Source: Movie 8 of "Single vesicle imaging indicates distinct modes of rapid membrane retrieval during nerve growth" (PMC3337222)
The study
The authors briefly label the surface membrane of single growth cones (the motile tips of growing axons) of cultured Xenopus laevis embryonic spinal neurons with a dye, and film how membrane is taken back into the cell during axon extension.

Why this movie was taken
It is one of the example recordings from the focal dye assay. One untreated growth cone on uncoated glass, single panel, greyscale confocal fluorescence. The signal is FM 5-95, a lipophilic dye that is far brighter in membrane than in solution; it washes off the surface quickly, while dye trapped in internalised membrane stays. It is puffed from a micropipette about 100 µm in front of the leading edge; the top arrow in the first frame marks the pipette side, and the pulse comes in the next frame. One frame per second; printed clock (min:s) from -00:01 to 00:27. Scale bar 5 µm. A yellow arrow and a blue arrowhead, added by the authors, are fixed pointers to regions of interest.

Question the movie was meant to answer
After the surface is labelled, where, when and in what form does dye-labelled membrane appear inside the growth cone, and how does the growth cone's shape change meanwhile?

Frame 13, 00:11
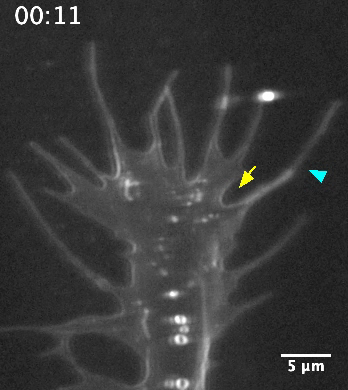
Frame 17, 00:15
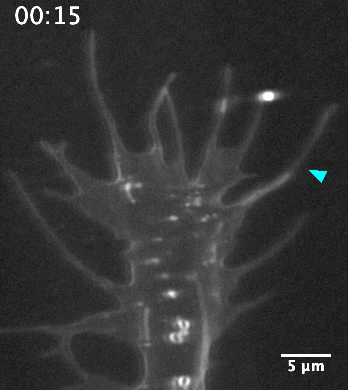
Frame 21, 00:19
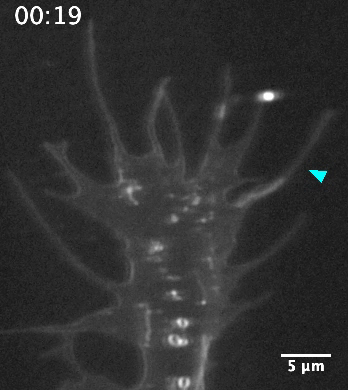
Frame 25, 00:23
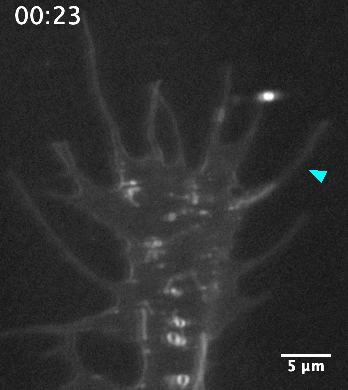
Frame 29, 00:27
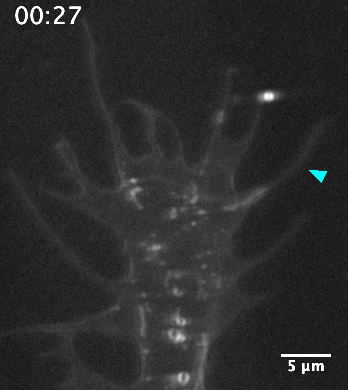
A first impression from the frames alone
A growth cone encloses a gap between its own protrusions and closes it with no seam or vesicle resolved in the closed gap. Seen: a spike crosses the cleft mouth by 00:19, enclosing a dark pocket about 2 µm wide. It shrinks at 00:22-00:23 and is gone at 00:24, leaving a smooth margin and no resolved vesicle where the pocket was. Inference: if the pocket was a through-hole bounded by one cell's edges, seamless closure needs fusion of the plasma membrane with itself. The alternative is one sheet sliding over or under the other. The rod's inner end, which now lies inside the outline, could be what remains of the contact seam. The earlier closure behind the arrow raises the same question.

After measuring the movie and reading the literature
Growth cone closes a small edge gap
In one movie, a nerve growth cone fills a small gap between its moving edge and a finger-like protrusion within seconds, leaving no clear seam or vesicle at this resolution, but whether the membranes fused or only lie tightly together is untested.

The claim that matters, self-fusion of the growth cone's membrane, is untested. It needs a z-stack, electron microscopy or a cytoplasm-exchange test, and this movie offers none. What follows concerns one closure in one cell.

As a growth cone advances, the thin veil between filopodia moves outward and fills the cleft. Here a side spike from the veil also reaches across the cleft mouth, so a dark pocket is briefly surrounded by the cell's own edges and then disappears.

The pixels support this, with a correction. The cleft shrinks from 3.1 µm² at 00:13 to 0.4 µm² at 00:23 and is gone at 00:24. The reader dated enclosure to 00:19, but a closed rim is measurable only at 00:22 and 00:23, and it reaches only about three quarters of sheet brightness. The filled area then matches neighbouring sheet (0.99-1.07 against 0.99-1.06), with drift negligible.

Some results go the other way. A weak peak persists where the new margin meets the rod, so a short seam is not excluded, and a small spot lies 2.5-3 µm away across the rod, although it predates full closure. My double-sheet control failed, so even brightness argues only loosely against overlap. The missing vesicle is weak evidence: surface dye has mostly washed off, and in the paper about a third of self-contacts have none.

One proposal can be dropped. The bright rod is not a leftover seam. It exists about 20 s before the closure and slides inward, its outer end at about 10 µm/min, matching the endocytic tubule the authors describe at this place and rate. It may hide a seam beside it.

The full pattern repeats in 0 of 5 other movies. The one clearly enclosed gap, in the DIC movie, closes with folds, a seam lasting to 00:26 and vacuole-like bodies. Gaps fill without a resolved seam in two more, one with vesicles nearby and one without, under cytochalasin D (Figure 7C).

The source paper states that adjacent sheets fuse near filopodial bases and leaves the mechanism open. Figure 9A prints this pocket at 0:20 and its absence at 0:25 without comment. Hole sealing by a cell's own edge is known in endothelial cells (PMC8185649).

Verdict: a real event of a class already reported. Self-fusion and unresolved apposition are equally likely (about 40% each), with incomplete enclosure at 20%. These are judgements, not measurements.

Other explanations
(1) Tight apposition, or a narrow overlap or underlap, without fusion: about 40%. For: the file 9 closure shows folded edges and a dark seam to 00:26; the rod could mask a seam here. Against: a wide overlap should brighten the fill, which stays at 0.99-1.07, but no double-sheet positive control worked.
(2) Never a sealed through-hole, with the spike at another height or the rim open above or below the plane: about 20%. For: the mouth barrier peaks at 0.77, short of sheet level, and there is no z-stack. Against: the pocket is about as dark as the open cleft, and the fill follows the ring stage within 1 s.
(3) The rod is the remains of the contact seam: rejected, under 5%. It is measurable from 00:03-00:04, long before closure, and both ends slide inward; the outer end moves 3.35 µm from 00:07 to 00:27 (about 10 µm/min), the inner end about 1.9 µm. This fits the authors' peripheral tubule (Figure 9A, 10 µm/min). Its measured length falls from 6.5 to 5.0 µm, so the movement is not perfectly rigid.
(4) Drift, focus change or frame artefact: under 3%. Drift under 1 px, nearby filopodia unchanged.

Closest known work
PMC3337222 (source, opened) is nearest. Same: self-contact of adjacent sheets at filopodial bases described as fusion, and contacts without vesicles counted. Left as new: only a measured description of one pocket that is pictured but not discussed.
PMC8185649 (opened, passages) is the nearest other paper. Same: a cell's own edge seals a hole through itself (endothelial transcellular tunnels), with WAVE at the saddle-shaped rim. Differs: a tunnel in a flat cell, not a cleft between protrusions, and not a growth cone.
Abstracts only, not opened: PMC10959525 and PMC5490010 (widening of the same tunnels); PMC5931541 (auto-fusion of a C. elegans tube cell by AFF-1; no lamellipodial edge); PMC4167701 (lamellipodia advancing and retracting around filopodial shafts in fibroblasts).

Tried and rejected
Area at threshold 0.5 lost the pocket at late frames, so 0.7 and a route-height test at three smoothings were used. A fixed-patch comparison was superseded by control patches. A bright folded lobe near (233,236), frames 5-8, was tried as a double-sheet control and failed, because labelling was still uneven; the brightness test is therefore uncalibrated. Rod-as-seam was tested by end tracking and rejected. Literature searches found no closer open paper; absence from the open part of PMC is weak evidence.

